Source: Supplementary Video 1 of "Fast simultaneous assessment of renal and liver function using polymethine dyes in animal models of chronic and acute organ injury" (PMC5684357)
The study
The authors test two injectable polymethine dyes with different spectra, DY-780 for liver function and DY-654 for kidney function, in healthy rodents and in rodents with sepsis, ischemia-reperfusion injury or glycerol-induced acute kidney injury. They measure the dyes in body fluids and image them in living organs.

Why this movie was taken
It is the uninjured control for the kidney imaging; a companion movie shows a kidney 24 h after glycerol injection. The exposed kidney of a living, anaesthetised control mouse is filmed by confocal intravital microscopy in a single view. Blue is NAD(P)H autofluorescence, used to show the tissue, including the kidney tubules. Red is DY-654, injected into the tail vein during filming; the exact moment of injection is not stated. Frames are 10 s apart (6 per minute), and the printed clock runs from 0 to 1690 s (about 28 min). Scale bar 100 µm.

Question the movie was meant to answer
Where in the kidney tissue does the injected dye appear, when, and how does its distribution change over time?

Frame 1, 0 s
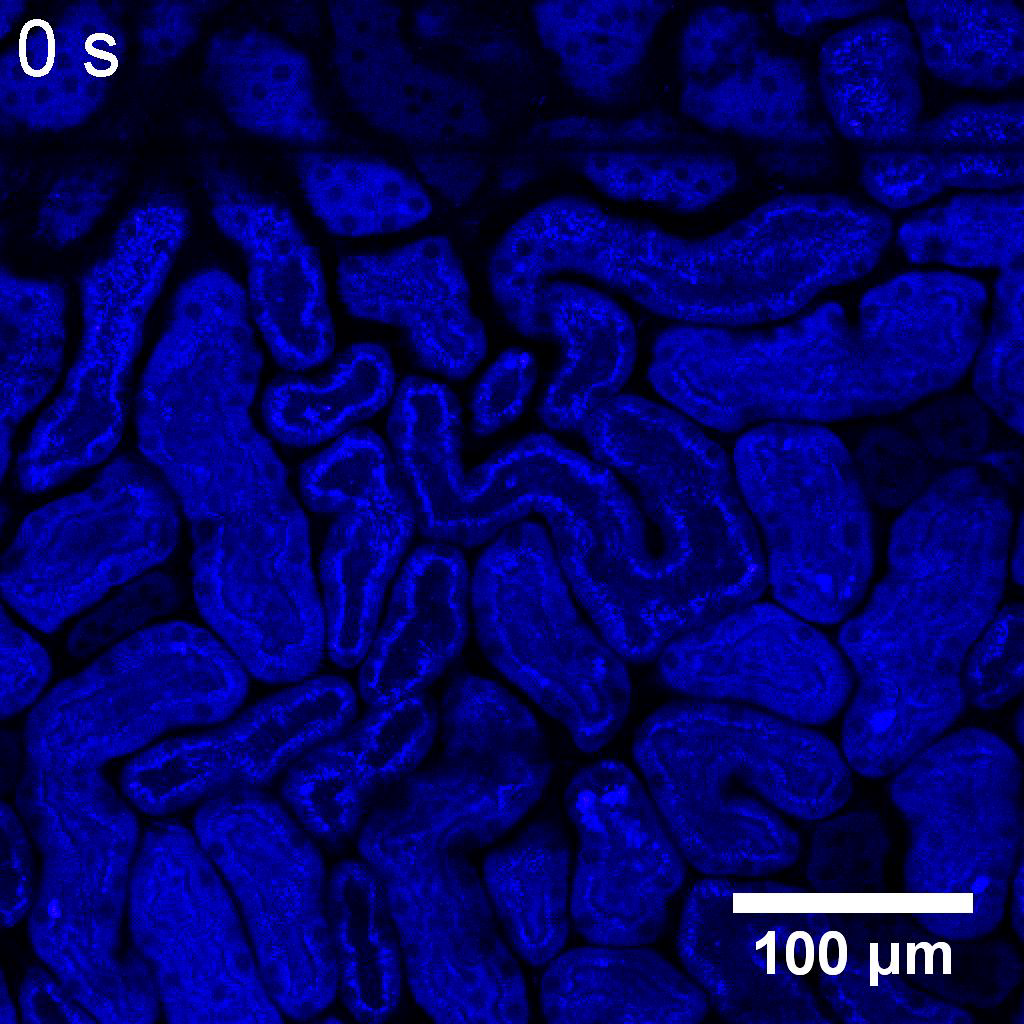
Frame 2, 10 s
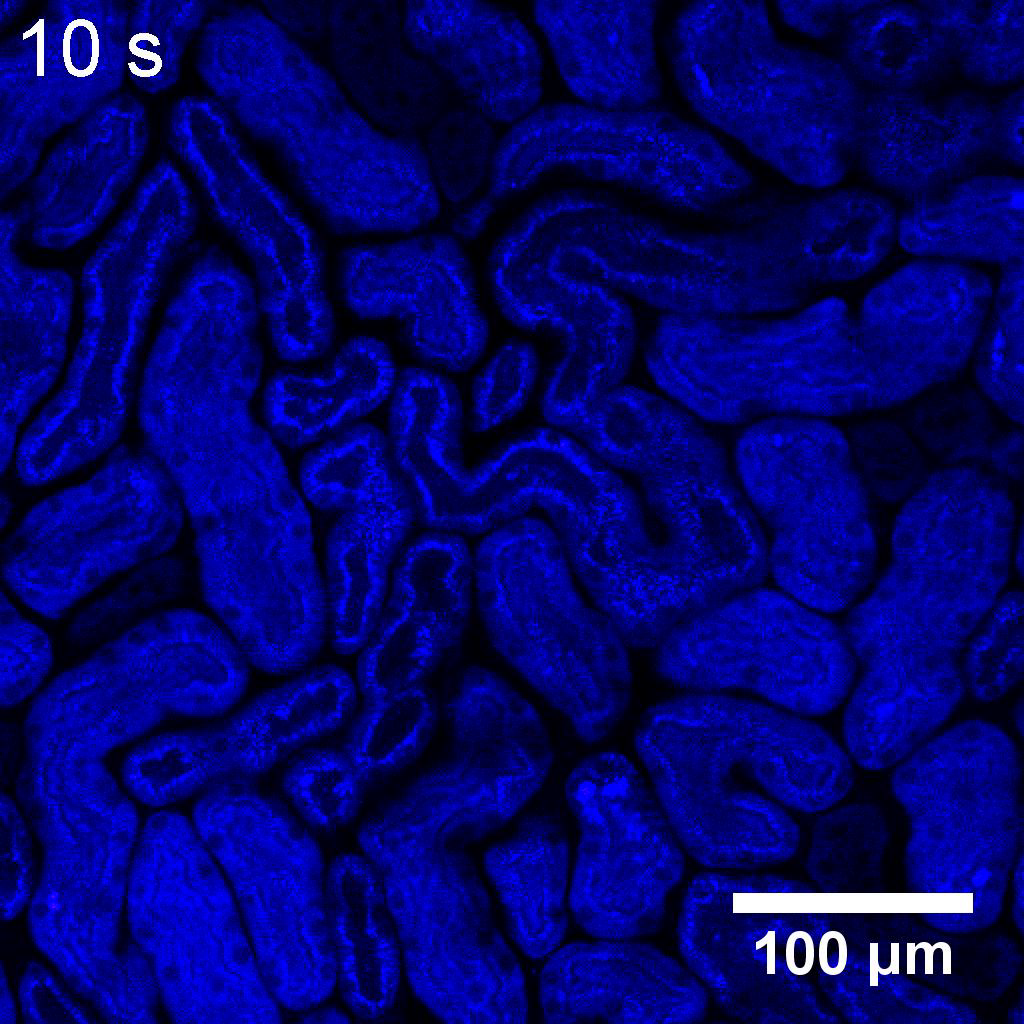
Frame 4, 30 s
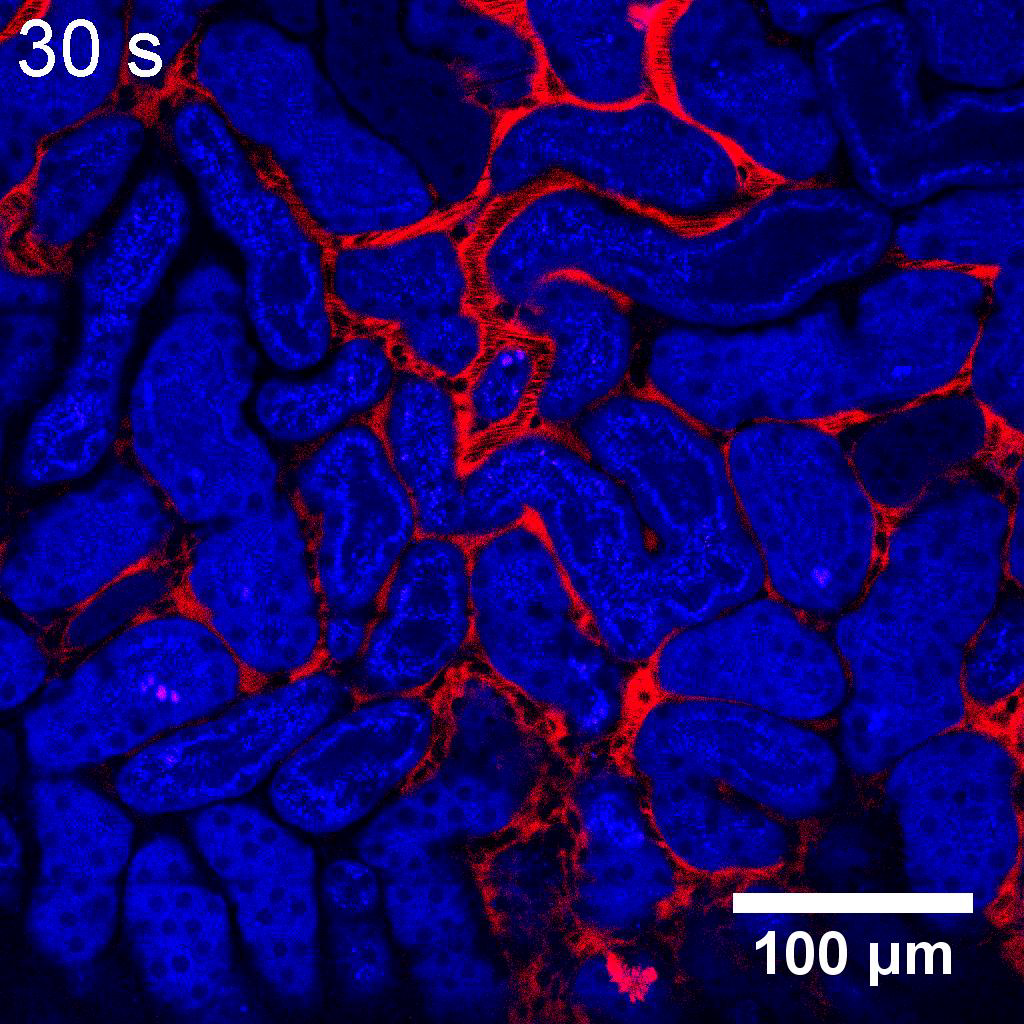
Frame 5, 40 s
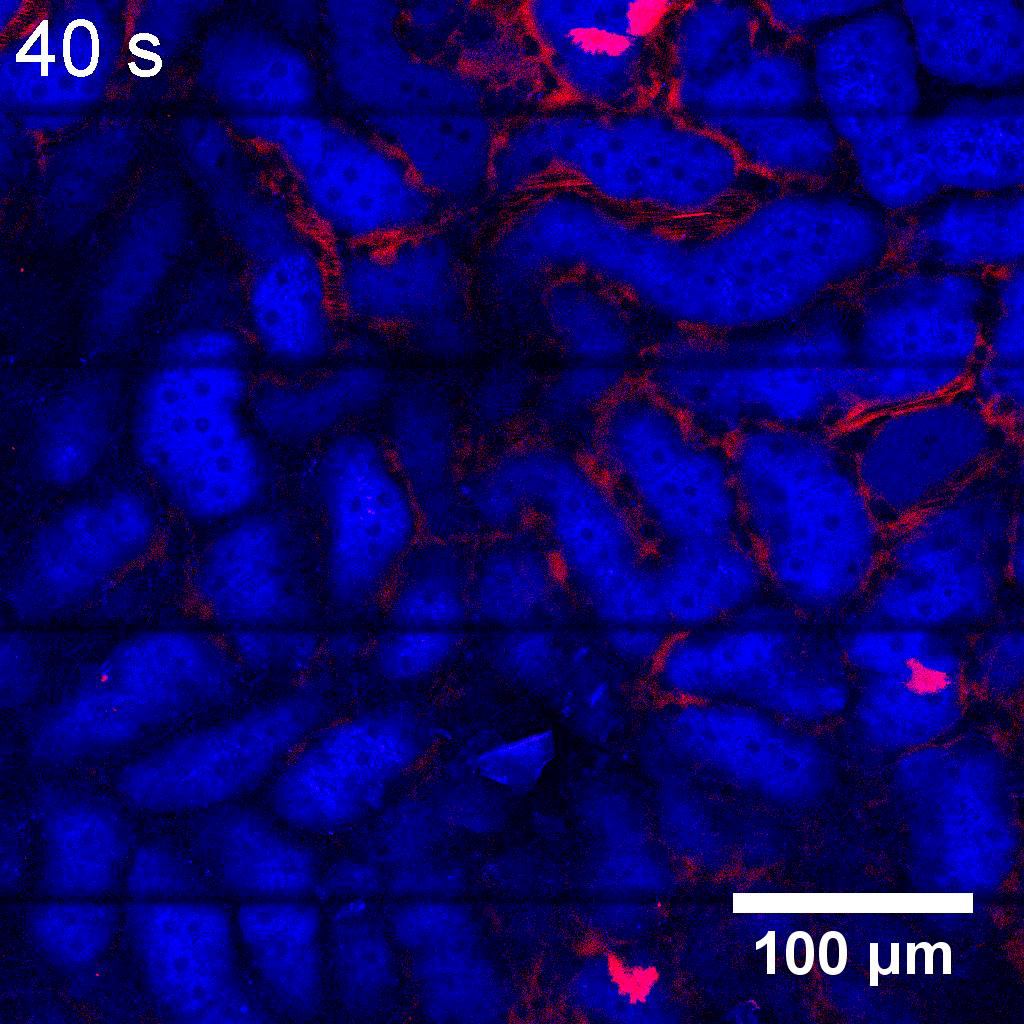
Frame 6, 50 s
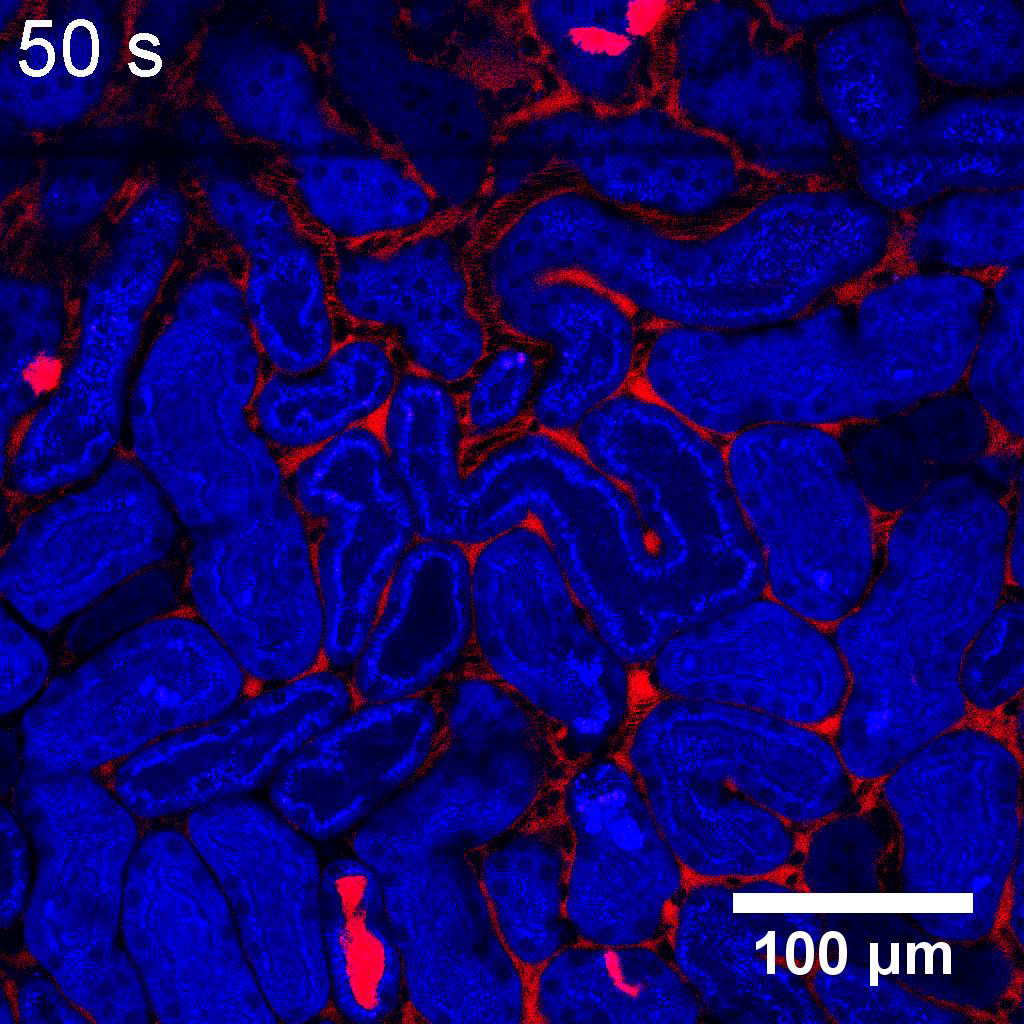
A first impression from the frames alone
Tubule NAD(P)H signal appears to fall when a closed lumen opens. Seen: at baseline most broad tubules with line-like lumens have similarly strong NAD(P)H. By the end, the tubules that never visibly opened remain strong, while neighbours that opened are clearly dimmer. The right-hand long tubule and its round neighbours are bright at 860 s, and their walls look dim once dye fills them at about 910 s. Uniform bleaching or a global loss of focus would not spare the closed tubules. Inference: opening may bring a redox change. Closed, non-filtering segments may hold NADH reduced because of low oxygen or low transport demand, and opening would oxidise it. Against a purely flow-driven effect, the right-hand walls stay dim while their dye column appears stationary. Distension could also dilute the signal by thinning the wall, unfolding the apical membrane or mixing wall and lumen within the optical section. The notes used NAD(P)H only as an anatomical stain.

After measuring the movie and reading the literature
Opening kidney tubules darken centrally, walls barely
When closed kidney tubules suddenly open, the blue cell glow drops mainly in the middle, where fluid takes the place of cell material, while the outer wall changes little and not in a consistent direction.

The first reader saw tubule walls dim when a closed lumen opens, and proposed that NADH is oxidised as the segment begins to carry fluid. Two tests come first. The redox test cannot be run: the movie has no lifetime, flavin, oxygen or depth data. And one wall test partly went against my own reading: in a band following the moving tubule edge, 4 of 8 opening tubules fell 4-8% relative to five closed ones, beyond their placebo ranges, while the other four did not.

The main loss, however, is central. In 8 of 8 openings the area that fills with dye loses blue, by 7-48%. Difference maps and kymographs show compact dark patches inside the dye outline with persistent wall bands either side. One opening in the injured-kidney movie darkens without visible dye, and DY-654 absorbs mainly near 640 nm, so dye absorption is an unlikely cause.

Splitting the wall by depth, with positions matched, makes the residue small and uneven. In the outermost strip, 5 of 8 tubules stay within 1.5% of closed tubules, including the three that the reader named; 2 of 8 fall 6%; 1 of 8 rises 5%. In the long right-hand tubule the fall grows from 1% at the base to 4% near the lumen, as expected if inner wall is averaged with fluid or pushed aside. In two tubules the fall is flat with depth, which mixing alone does not explain, but both opened while the imaging plane was drifting and closed tubules were brightening. Fixed-pixel measurements show no fall in the reader's three tubules, but they are lenient because walls move outward.

The strong final contrast has a second source. Closed tubules brighten with time, lose their central line and reveal nuclei, as if cut closer to the wall; between frames 20-27 and 80-87 the reader's three tubules, still closed, rose 10-16% and the closed controls 5-16%. That the cut became more tangential is inferred.

The other movies do not help: blue falls across the whole polymer-dye field, and the single injured-kidney opening has one steady wall and one 14% lower while displaced.

The paper's passages, kidney figures and supplement text use NAD(P)H to show tissue or damage, not opening; one supplementary image series could not be displayed. The nearest paper opened follows autofluorescence and lumen narrowing after ischaemia, without this alignment.

Conclusion: central darkening is real and most likely geometric. A wall change of a few percent in some tubules remains possible; its cause is untested and a redox reading is not supported.

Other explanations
1) Oxidation of NAD(P)H on opening (reader's idea). The needed tests (lifetime, flavin, oxygen, dye-free inflation with z-stack) cannot be run here. For: small falls in 4 of 8 bands, flat with depth in T5 and T8. Against: 5 of 8 outermost strips within 1.5% and 1 of 8 rises 5%. About 6% as a contributor.
2) Wall thinning, unfolding or changed cut on distension. For: T1 edge moves out about 4 px, one Movie 2 wall falls 14% while displaced. Against: thickness not measured in 3D. Likely, about 50%, as the source of the residual few percent; it is part of the geometric family above.
3) Dye absorbing blue, or codec/display effects. For: dye saturates and profiles are jagged in it. Against as main cause: lumens stay dark after dye clears (T5), one darkens without dye, and DY-654 absorption peaks near 640 nm and is low at 400-500 nm in Fig. 1C. About 4%.
4) Bleaching: field mean steady or rising. Under 2%.
5) Focal drift alone: it explains slow divergence but not the step in lumens.

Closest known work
PMC8050301 (opened, passages read): rat kidney intravital imaging of tubule autofluorescence and actin for 60 min of reperfusion, with lumens narrowing. Same: lumen state and autofluorescence in living tubules. Differs: injury model, no alignment to opening, no redox claim in passages read. PMC8988037 (opened, passages read): review; segments told apart by autofluorescence, depth reduces signal; no opening effect. PMC8210690 and PMC9192459 (search listing only): single-nephron filtration from dye arrival. Eight searches gave no report of wall NAD(P)H falling at opening. What would be left as new is only an unproven wall change of a few percent.

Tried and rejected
Thin adaptive basal strip: T1 123-125 before, 125 after, but masks patchy and wrong in T6, T8; an earlier version gave no output. Lines across T2, T3 vertical and the T1 end: edge finder jumped or dye overlapped. My first statement that walls match closed tubules rested on fixed pixels and was narrowed after the edge-anchored and depth-matched tests. Movie 3 test: controls fell 11-33%, few wall pixels. Movie 2: n=1, wall displaced. T4 was already filling at the start of measurement and was not used as an event.

